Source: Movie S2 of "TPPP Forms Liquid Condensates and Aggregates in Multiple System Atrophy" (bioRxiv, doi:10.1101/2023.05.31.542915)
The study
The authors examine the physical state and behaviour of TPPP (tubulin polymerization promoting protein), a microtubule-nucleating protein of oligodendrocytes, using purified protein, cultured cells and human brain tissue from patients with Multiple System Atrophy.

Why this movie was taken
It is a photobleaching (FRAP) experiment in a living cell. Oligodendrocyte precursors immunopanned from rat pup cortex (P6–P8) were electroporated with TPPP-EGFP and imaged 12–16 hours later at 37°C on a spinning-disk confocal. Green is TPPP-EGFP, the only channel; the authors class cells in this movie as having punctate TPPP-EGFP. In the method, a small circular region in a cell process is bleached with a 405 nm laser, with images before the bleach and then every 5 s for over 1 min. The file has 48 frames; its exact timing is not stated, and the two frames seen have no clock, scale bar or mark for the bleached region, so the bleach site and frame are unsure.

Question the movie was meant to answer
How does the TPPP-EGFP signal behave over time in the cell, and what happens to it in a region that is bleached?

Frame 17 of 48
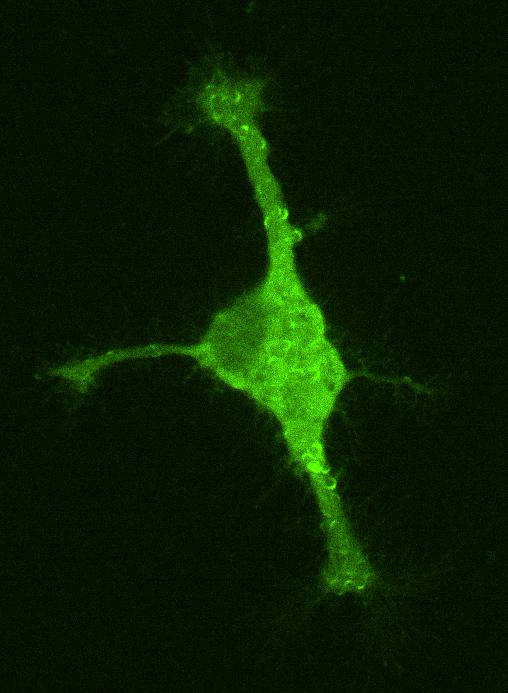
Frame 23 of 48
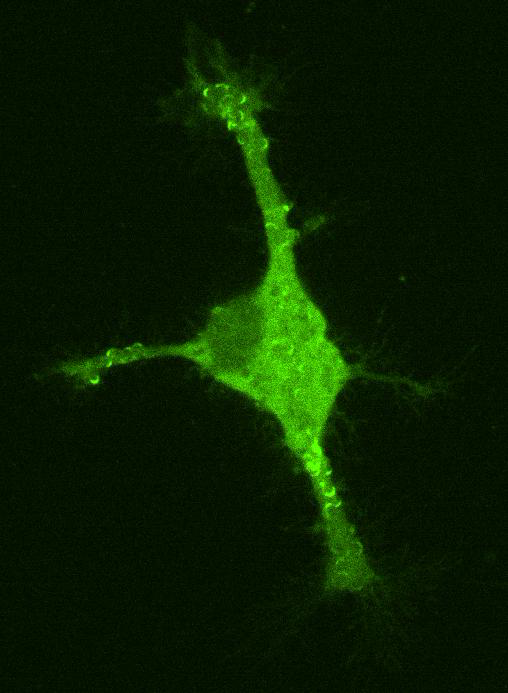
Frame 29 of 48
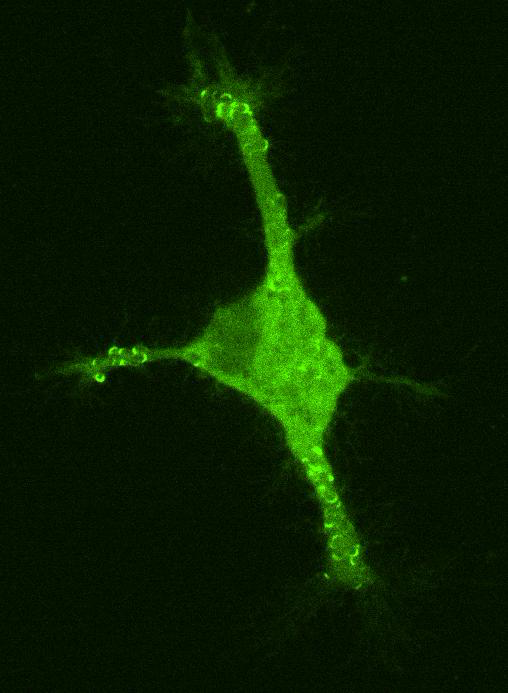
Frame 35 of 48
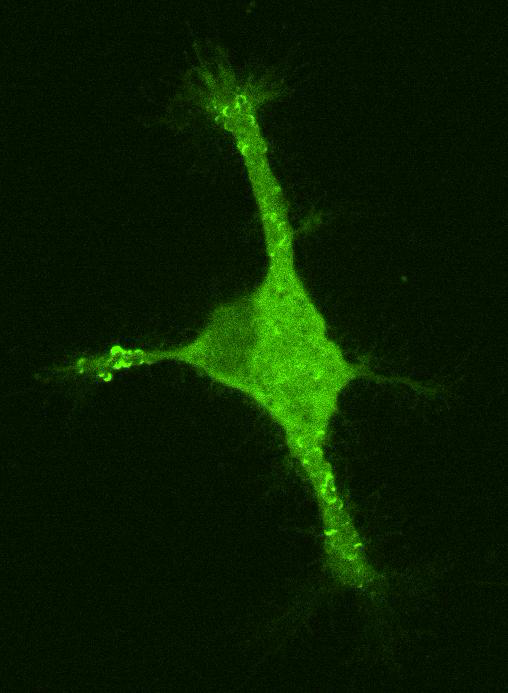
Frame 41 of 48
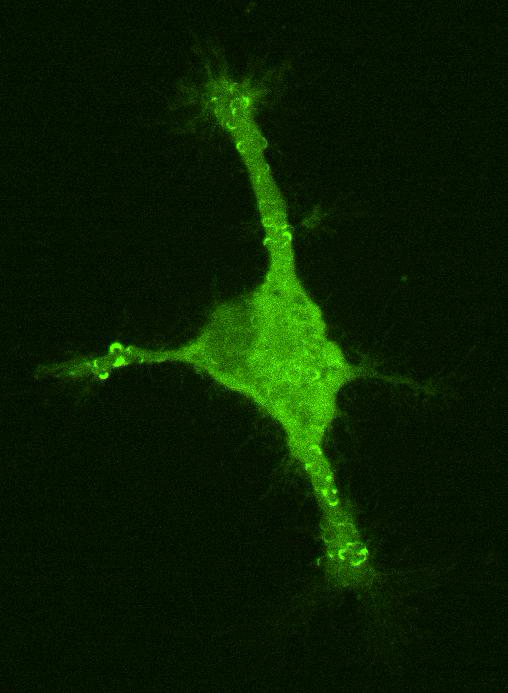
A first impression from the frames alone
After the bleach the left shaft gains a crowd of bright rings far richer than before. Seen: before the bleach this shaft has only faint puncta. From about frame 19 a spot, then rings and thick arcs build up, peaking around frames 34-38 and thinning later. This is an overshoot, not simple recovery. Known: 405 nm light can cause oxidative stress, calcium entry and membrane damage. Inference: the bleach may have triggered membrane remodelling or TPPP recruitment, so the rings could be a local damage response. Spontaneous turnover is also possible, because the upper tip gained many crescents before the bleach and unbleached shafts also form rings.

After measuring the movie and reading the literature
Bright protein rings crowd one shrinking cell arm
In one filmed oligodendrocyte-lineage cell whose three arm tips were laser-bleached, one arm of the three later drew inward, swelled and filled with lasting bright arcs and rings of the protein TPPP, well beyond its starting level; whether the laser caused it is untested.

The movie cannot say why this happened: there is no unbleached punctate cell, no membrane or actin marker and no EGFP-only control. What it shows is one large event, in 1 of 3 bleached arms of one cell.

The event is real. Before the bleach the left arm is a thin shaft with a spread tip and a few faint dots. Dots return at frames 13-16, a bright arc settles near the tip at frames 18-20, and from about frame 21 the shaft swells and fills with arcs and rings. Its signal peaks at 2.65 times the pre-bleach level at frames 36-37 and ends at 2.2 times. The soma and upper shaft do not rise, so this is not a change of focus or gain across the field.

Two details correct the first reader. Three tips were bleached, not one. And most left rings form just outside the bleached circle, on its soma side.

The burst goes with a change in the arm's shape. The left arm's contents shift about 2 µm inward, the bottom arm's about 0.9 µm and the top arm's not at all; bright signal behind the bleach rises 3.77, 1.69 and 1.21 times in the same order. Three arms are too few to prove the link. The left shaft widens in 6 of 6 segments. Widening comes before the rim in 3 of them and with it in the other 3, so I no longer claim that bulges generally come first; brightening can also inflate measured width. The arm's total signal rises 1.28-fold. My reading, at about even odds, is local contraction and bulging with TPPP on the rims. Blebs, ruffles and large vesicles cannot be separated.

The laser remains possible. The most deeply bleached tip reacted most, and zones behind all three tips end above their start, though the top arm stays within its earlier range. Against it, only one burst is large, the inside of the bottom circle stays at 0.46, the lower shaft rises even farther away, gain does not follow distance from the bleach, and similar arcs formed before it.

The paper describes motile puncta with a 21 s half-time. Fig. 2J shows this cell but ends at 60 s, about frame 19, with no inset for the left tip. The nearest opened paper reports blebs on living glia; TPPP on such rims is what is left as new, and the original TPPP paper could not be read. Decisive tests are unbleached punctate cells filmed for four minutes, membrane and actin markers, and free EGFP under the same bleach.

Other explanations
Trigger and identity are separate questions.
1. Trigger: 405 nm damage response (about 30%). For: begins after bleach; the most deeply bleached tip reacts most; zones just behind 3 of 3 circles end above pre-bleach (3.77, 1.69, 1.21), a pattern found after the fact, and the top gain lies within its pre-bleach range (mean 10.3, pre 5.4-13.0). The small unbleached right arm falls to 0.26, but from almost nothing. Against: large burst in 1 of 3 bleached arms; inside the bottom circle signal stays at 0.46; the lower shaft beyond 75 px also rises (1.87), so the rise is not confined to the bleach edge; gain does not follow distance over tiles (rho -0.10, p 0.61); onset lags about 50-80 s; arcs fluctuated before bleaching.
2. Trigger: spontaneous arm-by-arm remodelling (about 55%). For: pre-bleach arcs, fluctuating tips, 1 of 3. Against: no other site reaches this density; only five pre-bleach frames (about 25 s). The remaining 15% is another or mixed trigger.
3. Identity: new TPPP condensates (about 15%). Against: bright rims with darker centres on bulging edges, unlike filled droplets in Fig. 2C-D and S1.
4. Focus or thickness effect as main cause (about 15%). For: contraction thickens the arm and width tracks brightness at zero lag. Against: sharp rims, stable rest of cell.
5. Simple FRAP recovery: rejected, 2.65x pre-bleach.
6. Macropinosomes or other named organelles: cannot be separated from blebs here.

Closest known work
Nearest opened: PMC4024314 (passages on blebs): GFP-labelled astrocytes form blebs in time-lapse, and it cites the same for oligodendrocytes during myelination. Same: rounded membrane bulges on living glia. Left as new here: TPPP-EGFP rims on such bulges, and a burst with one arm's contraction in a FRAP movie.
PMC7817837 (passages): blebs expand, then reassemble an actin cortex before retracting. Similar to the bulge-first order, which I see in only 3 of 6 segments. Differs: tumour cells, actin-related proteins.
PMC8718804 (passages): blue light alters PC3 motility; blebbing is an insensitive readout. Differs: not focal 405 nm, not glia.
PMC3267745 (opened, word search 'bleb' found nothing).
PMC3676349 (abstract only): oligodendrocyte processes retract and regrow without cell death after injury or NMDA.
PMC7214773 (original TPPP/Golgi outpost paper): not openly available, not read, so prior TPPP rings there cannot be excluded.

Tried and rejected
Simple recovery (2.65x pre). Global focus, gain or splice. Pure redistribution from the tip (whole-arm total 1.28x). Distance-from-bleach rule (rho -0.10, p 0.61). Gain confined to the zone behind each bleach (lower shaft beyond 75 px also 1.87). General bulge-before-rim order (3 of 6 before, 3 of 6 together, lag 0 in 4 of 6); my earlier single-site reading is withdrawn as a rule. Spot count as readout (rings merge). Soma spot area (texture SD 14). The first reader's single-bleach-site assumption (there are three).

